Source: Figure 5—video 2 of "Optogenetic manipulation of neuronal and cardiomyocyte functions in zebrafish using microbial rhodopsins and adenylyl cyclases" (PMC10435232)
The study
The authors express light-activated proteins from microbes in neurons or heart muscle cells of living zebrafish larvae, shine light on them, and test how cell and tissue function responds.

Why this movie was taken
To follow calcium in the heart while one of these tools, GtACR1-EYFP (a light-gated anion channel), is being activated. The larva is 4 days old, anaesthetised and embedded in agarose; its heart muscle cells express both GtACR1-EYFP and the calcium sensor GCaMP6s (brighter when calcium rises). Single panel, greyscale, widefield fluorescence of the heart area, captured at 9 frames per second. The same blue light (470–495 nm, the label in the frame) both activates the channel and excites GCaMP6s; emission is collected at 510–550 nm, so EYFP may add some signal. The myl7:mCherry transgene marker is not imaged. The printed clock runs from 0.033 s to 19.753 s. No scale bar.

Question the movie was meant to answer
What happens to the calcium signal and to the movement and shape of the heart during illumination, and when and where?

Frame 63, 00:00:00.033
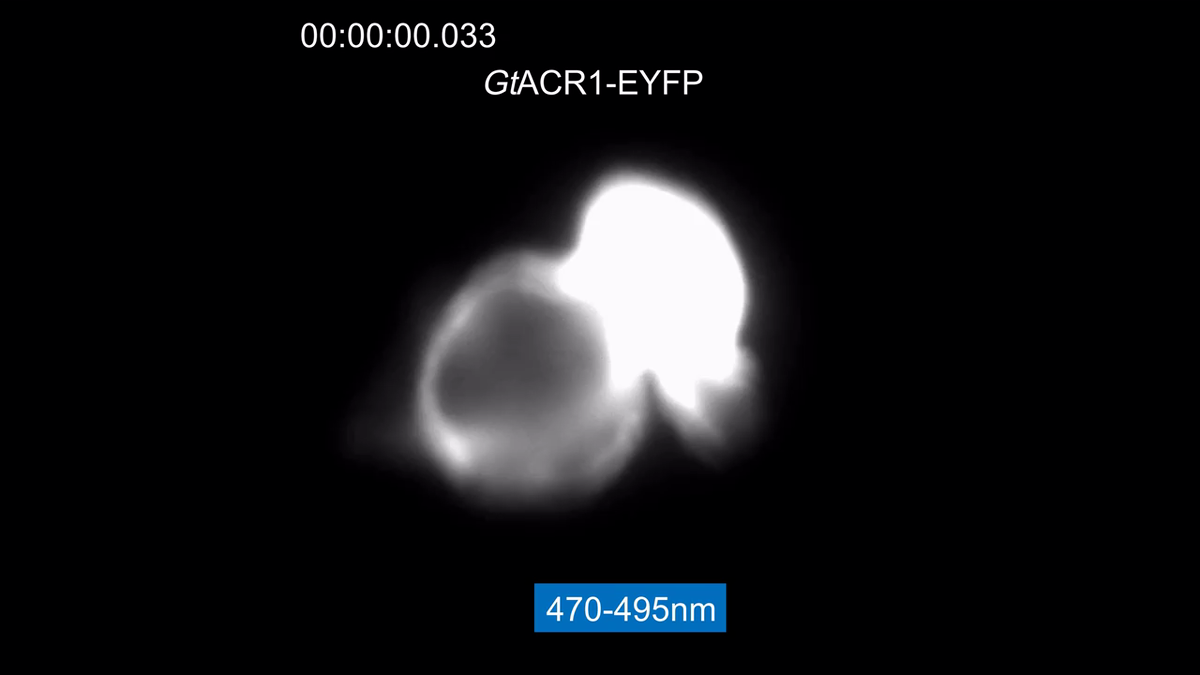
The larval zebrafish heart is a two-chambered pump. In each normal beat, a pacemaker at the inflow of the thin-walled atrium starts an action potential that crosses the atrium, pauses at the atrioventricular canal and then sweeps the thicker ventricle. Calcium enters each cardiomyocyte, triggers contraction, and is then pumped away so the chamber can relax and refill. GCaMP6s follows that calcium cycle.

The experiment asks what happens when blue light opens GtACR1. Chloride flow through this channel pulls the membrane toward the chloride equilibrium potential. In rabbit cardiomyocytes and zebrafish hearts that potential is less negative than rest, so sustained light arrests the cells depolarised rather than hyperpolarised [PMC6304430]. Sustained depolarisation could inactivate sodium and calcium channels and block further beats.

The two chambers are in different states now. The dim, rounded chamber, probably the atrium, is small with a thick, hazy wall, as if it has just contracted and is beginning to widen. The compact neighbour, probably the ventricle, is saturated, consistent with high calcium during its activation, although thicker muscle and EYFP would also brighten it. The light came on at clock zero and nothing is visible before it, so there is no calcium baseline. With the ventricle already this bright in the first image, the beat probably began before the channel could act.

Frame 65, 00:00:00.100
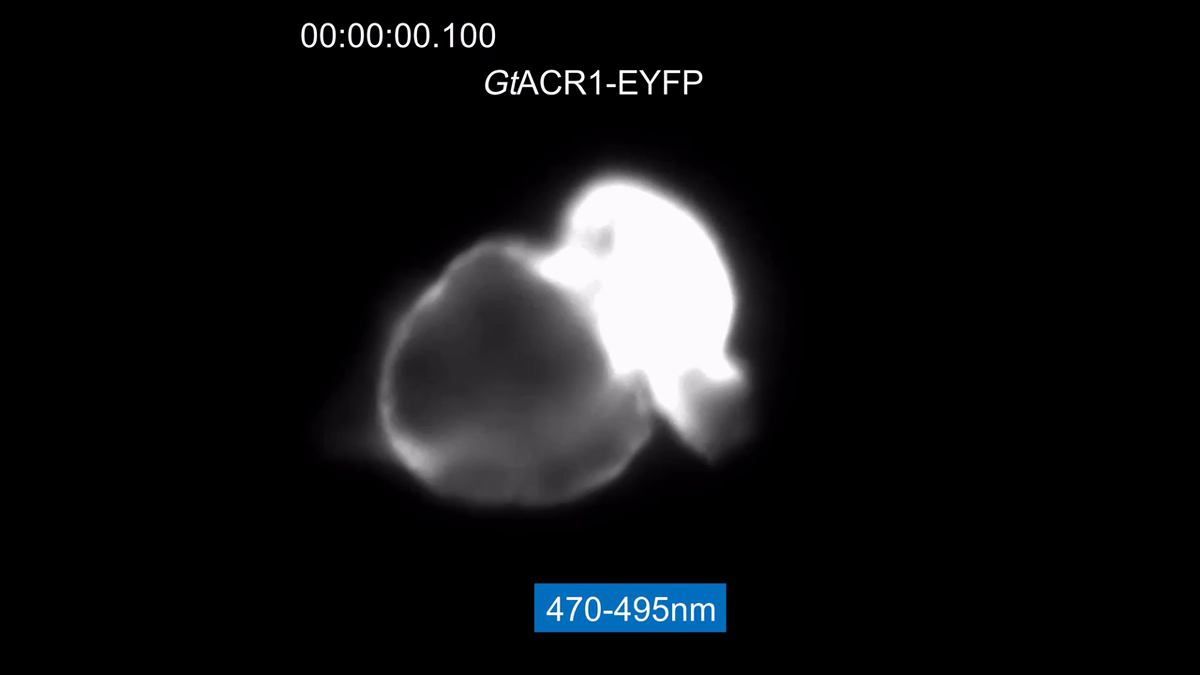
The atrium is relaxing and filling while the ventricle stays in its high-calcium phase, the alternation expected of a beating heart. In one camera interval, about 0.1 s, the atrium widens by about a fifth as its free wall moves outward, and the wall becomes thinner and dimmer. Atrial calcium is therefore probably still falling as SERCA and the sodium-calcium exchanger clear it, letting the muscle yield to venous inflow. Stretching also leaves less fluorescent muscle in the light path, so not all of the dimming need be calcium.

The ventricle remains mostly saturated. It shifts toward the atrium without clearly narrowing, and a small patch near the junction drops below saturation. It is probably still contracted or contracting, but saturation hides both its calcium course and any shortening.

GtACR1 opens within milliseconds in other cells, so the channel is probably already conducting, yet the heart has not stopped. This could be the last beat completing before any block takes hold.

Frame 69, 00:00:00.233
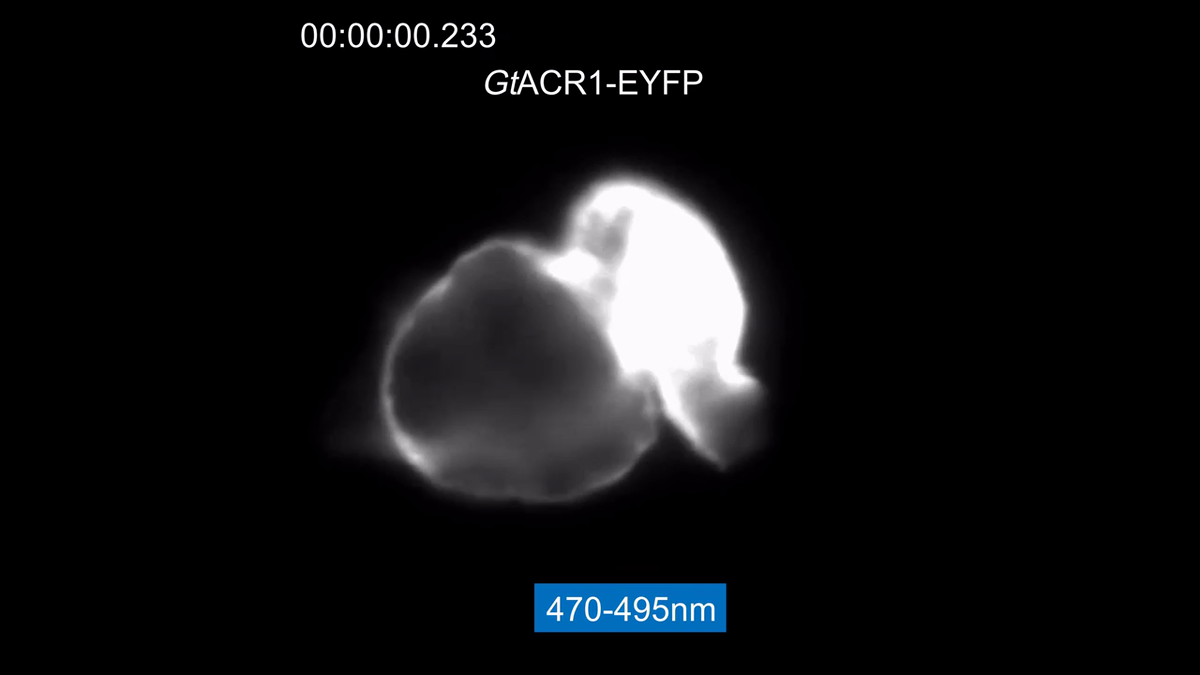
The ventricle is starting to come down from its calcium peak while the atrium stays relaxed, so the beat already under way appears to be running to completion. Ventricular GCaMP6s drops below saturation in a widening region facing the atrium, leaving a bright island near the probable atrioventricular junction, and in a smaller area at the opposite end. Calcium is probably being returned to the sarcoplasmic reticulum and exported from the cells. These regions may simply have less muscle in the light path and so leave saturation first, so they do not establish the order of repolarisation.

The atrium, ventricle and outflow end all shift a few percent of a chamber width in the same direction, away from the atrial side, so the ventricle's outer-wall movement is whole-heart displacement and says little about relaxation. The atrium dims a little more but hardly enlarges, suggesting that rapid filling is ending. No new atrial calcium rise has appeared. That pause is still compatible with normal diastole, so it does not yet show that GtACR1 has blocked the pacemaker or conduction.

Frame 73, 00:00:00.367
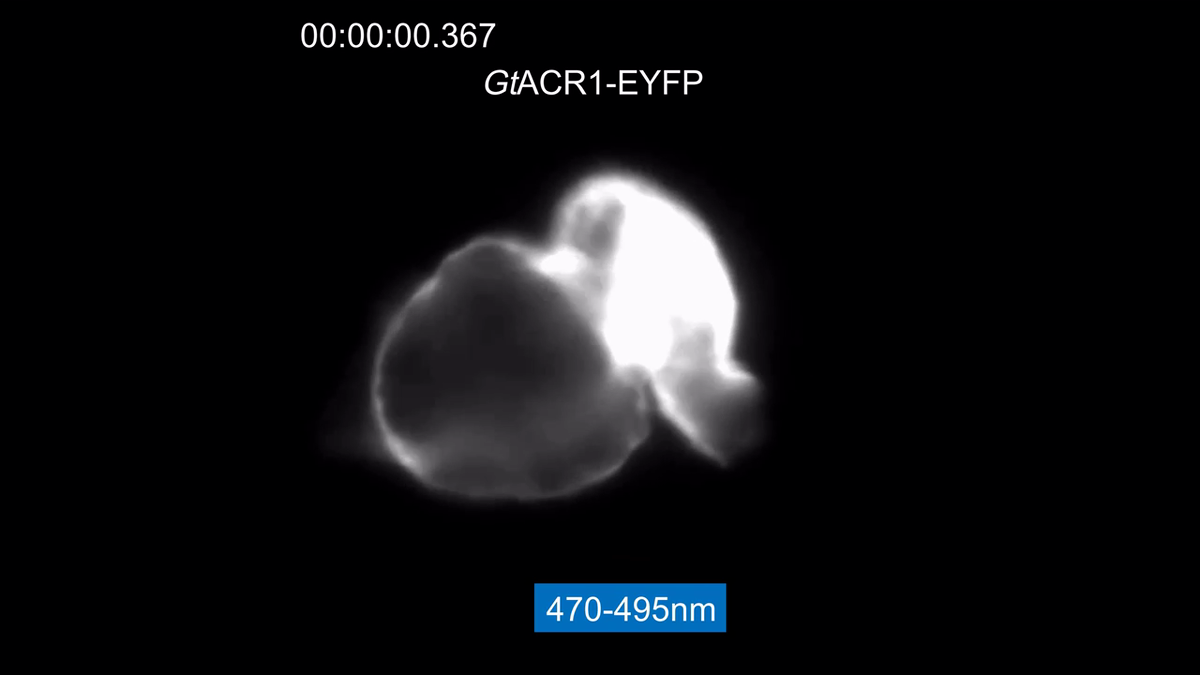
The ventricle continues to clear calcium from its last activation, and the atrium remains relaxed and unexcited. GCaMP6s falls below saturation across a larger area at the end of the ventricle away from the upper junction, probably next to the outflow tract, and fades further in the atrium-facing region and along the adjacent rim. The body of the chamber is still saturated, so calcium probably remains high there, although thick muscle and EYFP could keep it bright.

Both chambers swing back toward the atrial side with little change in size, and the probable outflow end moves less than they do. The heart is therefore rocking as a unit around that better-anchored end, perhaps recoiling as the ventricle slackens, and the movement is not evidence of a new contraction.

The atrium is slightly dimmer, with no new calcium rise. About a third of a second is still within a plausible beat interval for an anaesthetised larva, so arrest is not yet shown.

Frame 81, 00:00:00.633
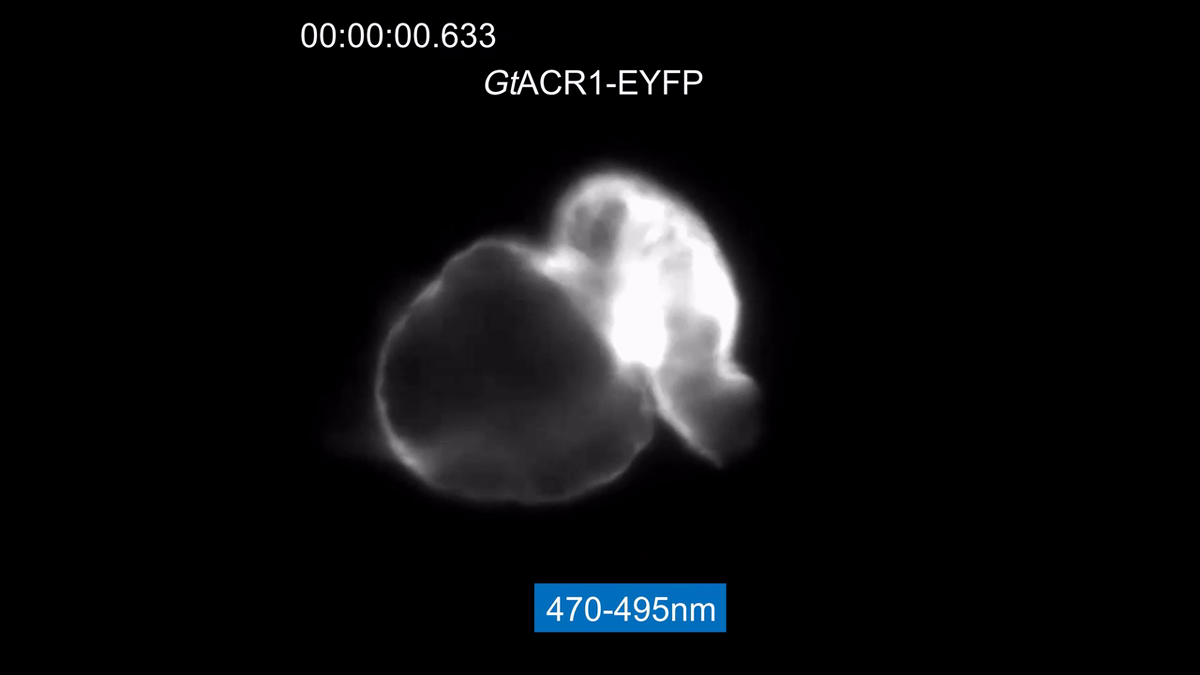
The heart has gone quiet: the ventricle is still clearing calcium from its last activation, and no new beat has started in either chamber. GCaMP6s has now fallen below saturation in the middle of the ventricle, first as small patches and then as a broad mottled area, probably thinner muscle and blood space between trabeculae. The outer wall and a column beside the atrium stay saturated, probably because more muscle lies in the light path there, so this still does not map the order of recovery. The gradual fall fits SERCA and sodium-calcium exchange, slowed in the readout by GCaMP6s's own unbinding; some EYFP bleaching could add to it.

The atrium dims slightly and stays distended. Both chambers drift a little back toward the ventricular side without contracting.

Larval hearts at this age usually beat two to three times per second, so over 0.6 s without atrial activation makes GtACR1 block increasingly likely. Falling calcium does not distinguish depolarisation block from silencing by shunting, and anaesthetic slowing remains possible.

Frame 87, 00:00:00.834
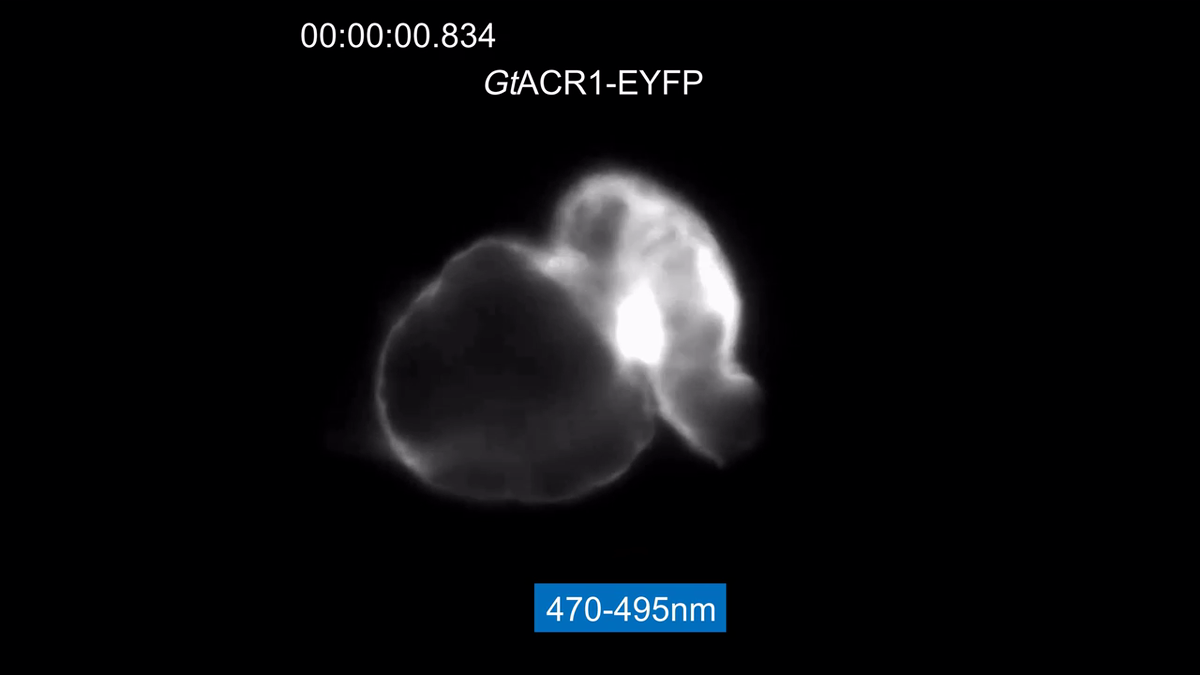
The heart has stayed still for another 0.2 s while ventricular calcium keeps falling, so no new activation has restarted the cycle. GCaMP6s has dropped below saturation across most of the ventricle, leaving two main saturated areas: the column beside the atrium and a stretch of the outer wall. Because neither chamber changes shape appreciably, this dimming cannot come mainly from stretching or movement of the muscle. Calcium removal, read out through the slow sensor, remains the likeliest cause, with some EYFP bleaching possible.

The saturated areas retreat most early in the interval and more slowly afterwards, as expected if clearance slows towards resting calcium, although clipping prevents a true decay rate.

The ventricle does not visibly enlarge as calcium falls, probably because it had mostly relaxed before the sensor caught up and now receives no atrial push. The atrium stays distended and dim. With both chambers silent for about 0.8 s, arrest under GtACR1 is more likely than an ordinary pause.

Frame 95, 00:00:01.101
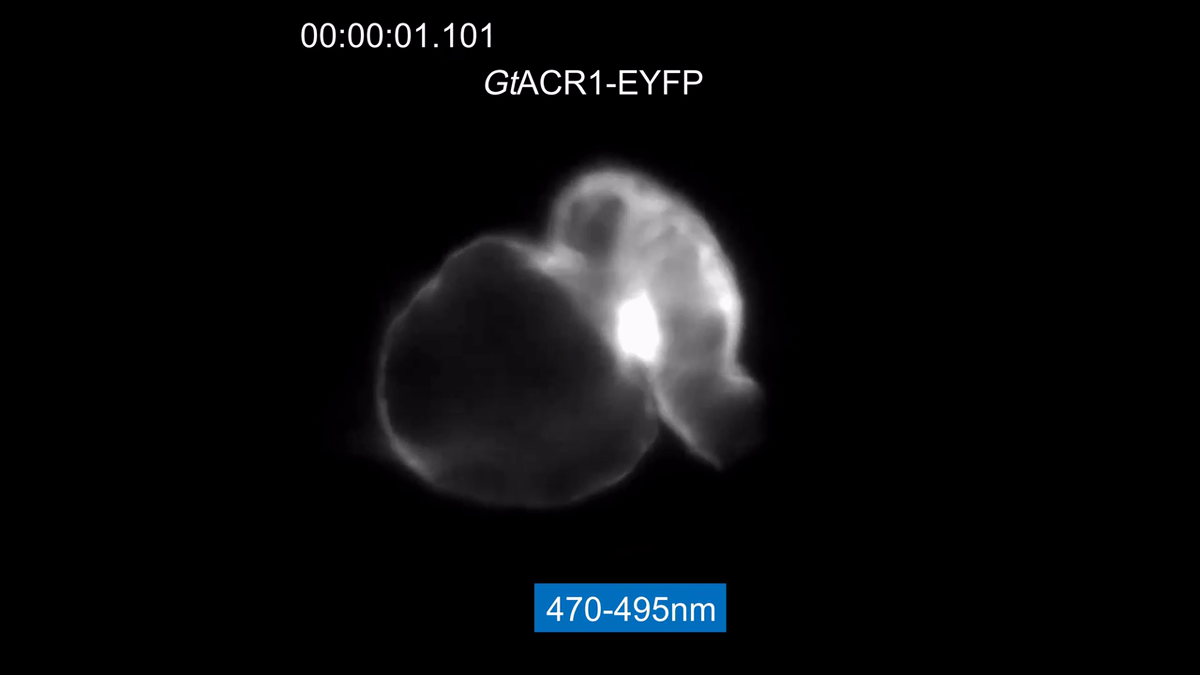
The heart remains arrested, and ventricular calcium is still falling toward its resting level more than a second into the record, when at least two or three beats would normally have occurred. Along the outer wall, GCaMP6s drops below saturation almost everywhere, leaving a tiny clipped spot, while the column beside the atrium shrinks only slightly. That column probably contains overlapping muscle at the edge of the atrioventricular canal, with EYFP added, so its persistence is not good evidence of a calcium hotspot. The rest of the ventricle and the atrial wall also dim, with no new calcium rise.

Within about a quarter of a second the ventricle and outflow end tip outward and swing back, and the atrium's lower free margin moves out slightly. The quick reversal and the movement of the outflow end point to a small mechanical disturbance rather than passive filling. Most of the outer-wall dimming came first, so movement is not its main cause. GtACR1 block of excitation is now the best explanation, but its electrical mechanism remains untested.

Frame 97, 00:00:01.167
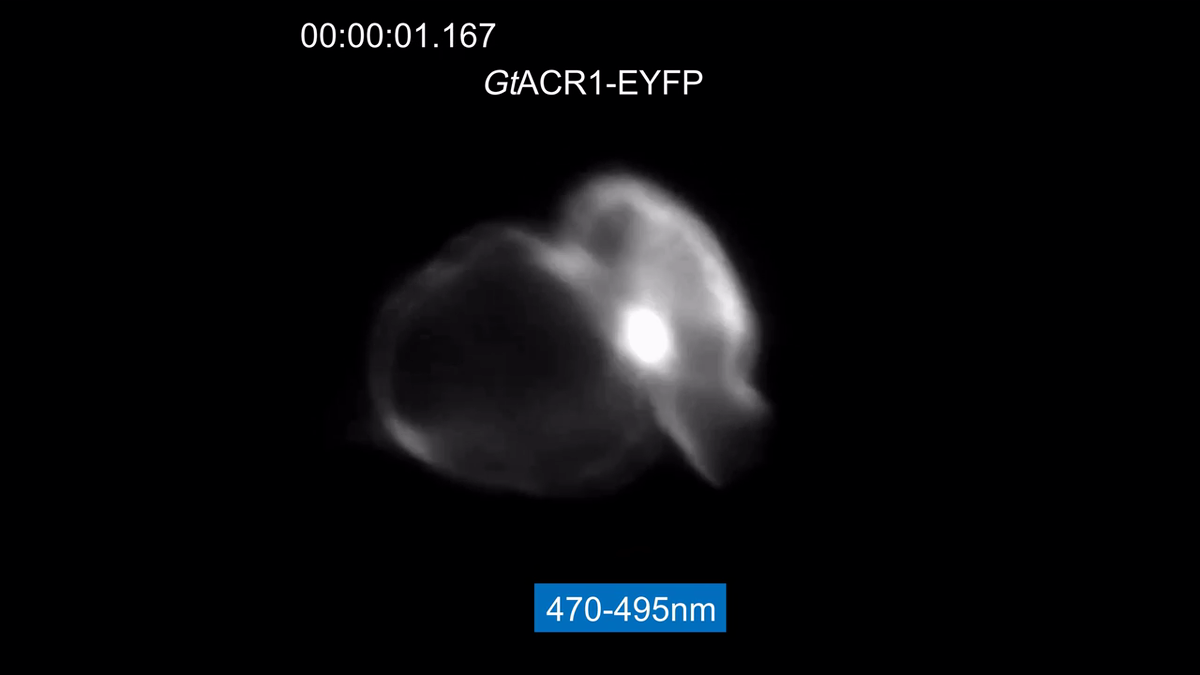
The heart is moved as a unit here rather than beating. Within one camera interval, about 0.1 s, the atrium swings toward the side of the ventricle's rounded end, while the outflow end and the adjoining ventricle swing the opposite way, together a slight rotation reaching about 5% of the atrium's width. The atrium keeps about the same overall size, and whole-heart GCaMP6s continues its smooth fall, so a cardiac contraction is unlikely to be the driver. A body or jaw twitch that escaped the anaesthetic is a plausible cause, though the body is not visible. GtACR1 here is expressed in heart muscle, so it need not affect body movement.

The atrial wall and ventricular trabeculae blur together, probably because the heart left focus or moved during exposure; the wall's apparent thickening and the smaller clipped column therefore cannot be read as contraction or calcium clearance. Arrest still appears to hold.

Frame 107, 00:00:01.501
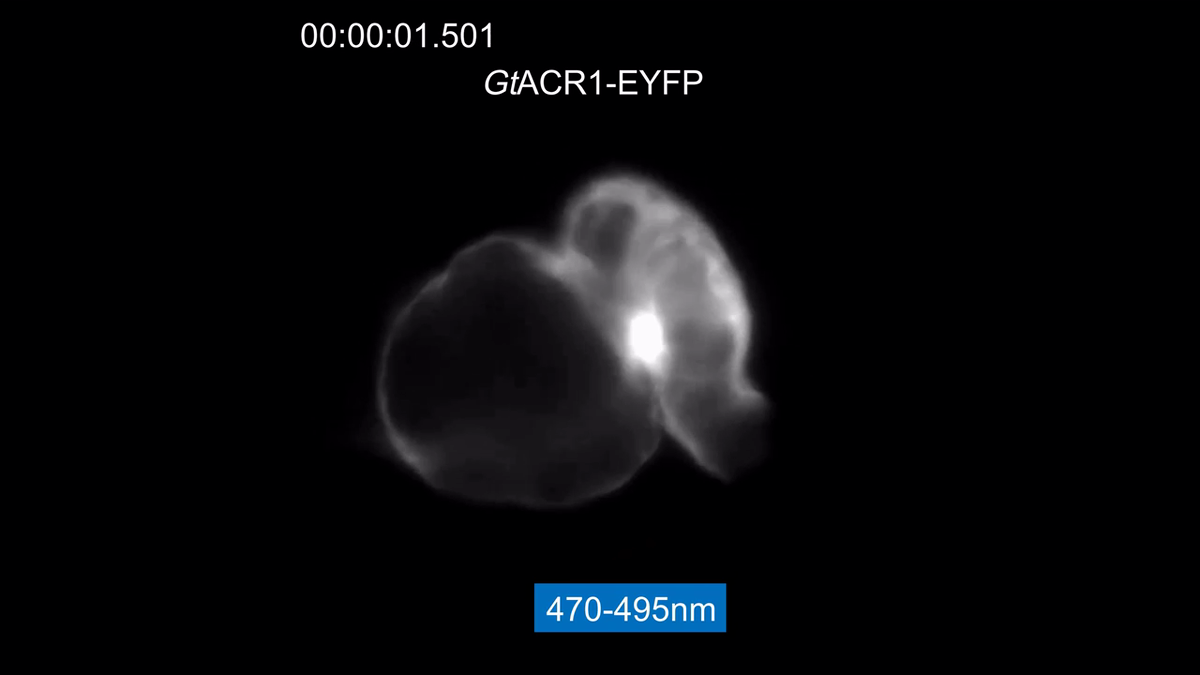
The heart settles after the displacement and is still arrested. The atrium swings most of the way back within about 0.1 s and the rest over the next 0.15 s or so, and only then does the heart become still. The atrium regains roughly its earlier place, but the outflow end and adjoining ventricle come to rest a few percent of a chamber width from where they began. Neither chamber empties or brightens. A brief body or jaw twitch that pushed a slack heart out of focus and left it slightly repositioned is likelier than a beat escaping the block.

The atrial wall is again a thin line around a wide lumen, and ventricular trabeculae are distinct, confirming that the wall's apparent thickening was blur. The mechanical jolt triggered no visible calcium wave, which fits muscle that cannot be excited but does not prove it.

The ventricle's unsaturated muscle still dims by roughly a sixth over this third of a second, and the saturated column shrinks. Calcium clearance, delayed by slow sensor unbinding, is therefore slowing but not finished, with some EYFP bleaching possible.

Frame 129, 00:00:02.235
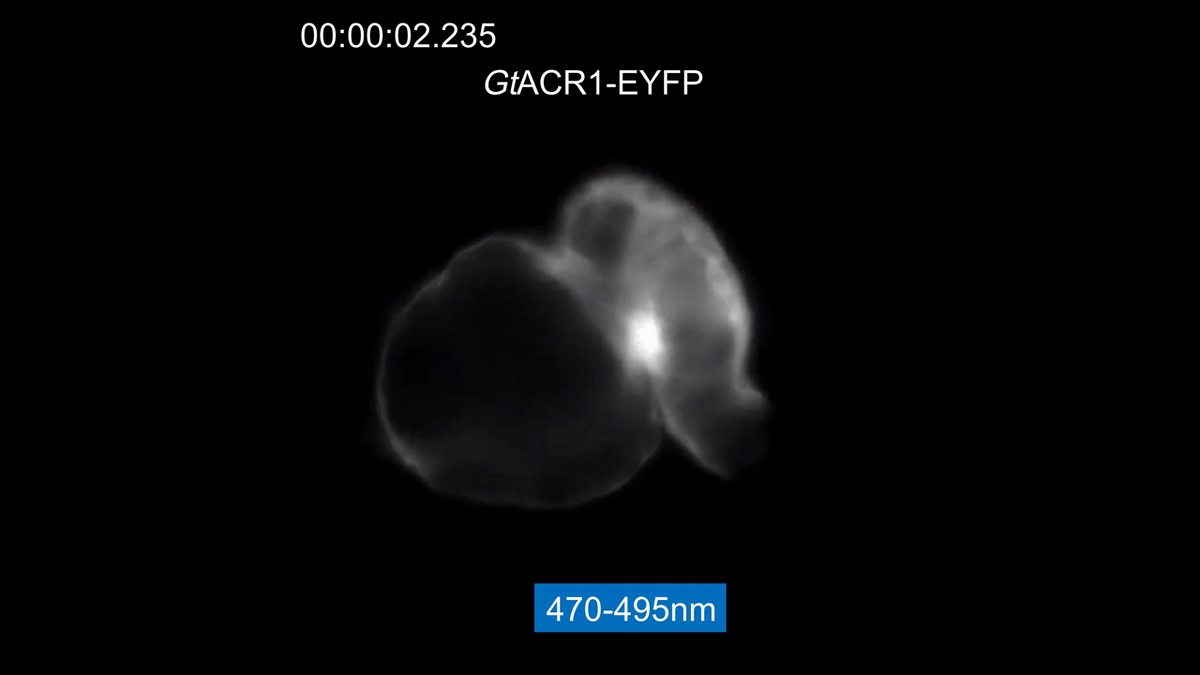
The heart remains arrested through another 0.7 s. Both chambers hold their shape, the atrium stays distended, and no calcium wave starts at the inflow or crosses into the ventricle. More than two seconds without a beat makes anaesthetic slowing alone an unlikely explanation.

The ventricle loses about another fifth of its brightness along the outer wall and trabeculae, and the saturated column beside the atrium shrinks to a soft-edged core. With the heart still, neither stretch nor focus readily explains this. The fall is slower than in the first second, as expected for a tail of clearance by SERCA and sodium-calcium exchange seen through a slow sensor, with bleaching of EYFP and GCaMP6s possibly adding to it. The column's fading alongside its surroundings supports overlapping muscle over a persistent calcium hotspot.

If GtACR1 is holding these cells depolarised, calcium channels have probably inactivated, because sustained calcium entry should raise GCaMP6s and perhaps muscle tone; neither is visible. Silencing by shunting would look the same here.

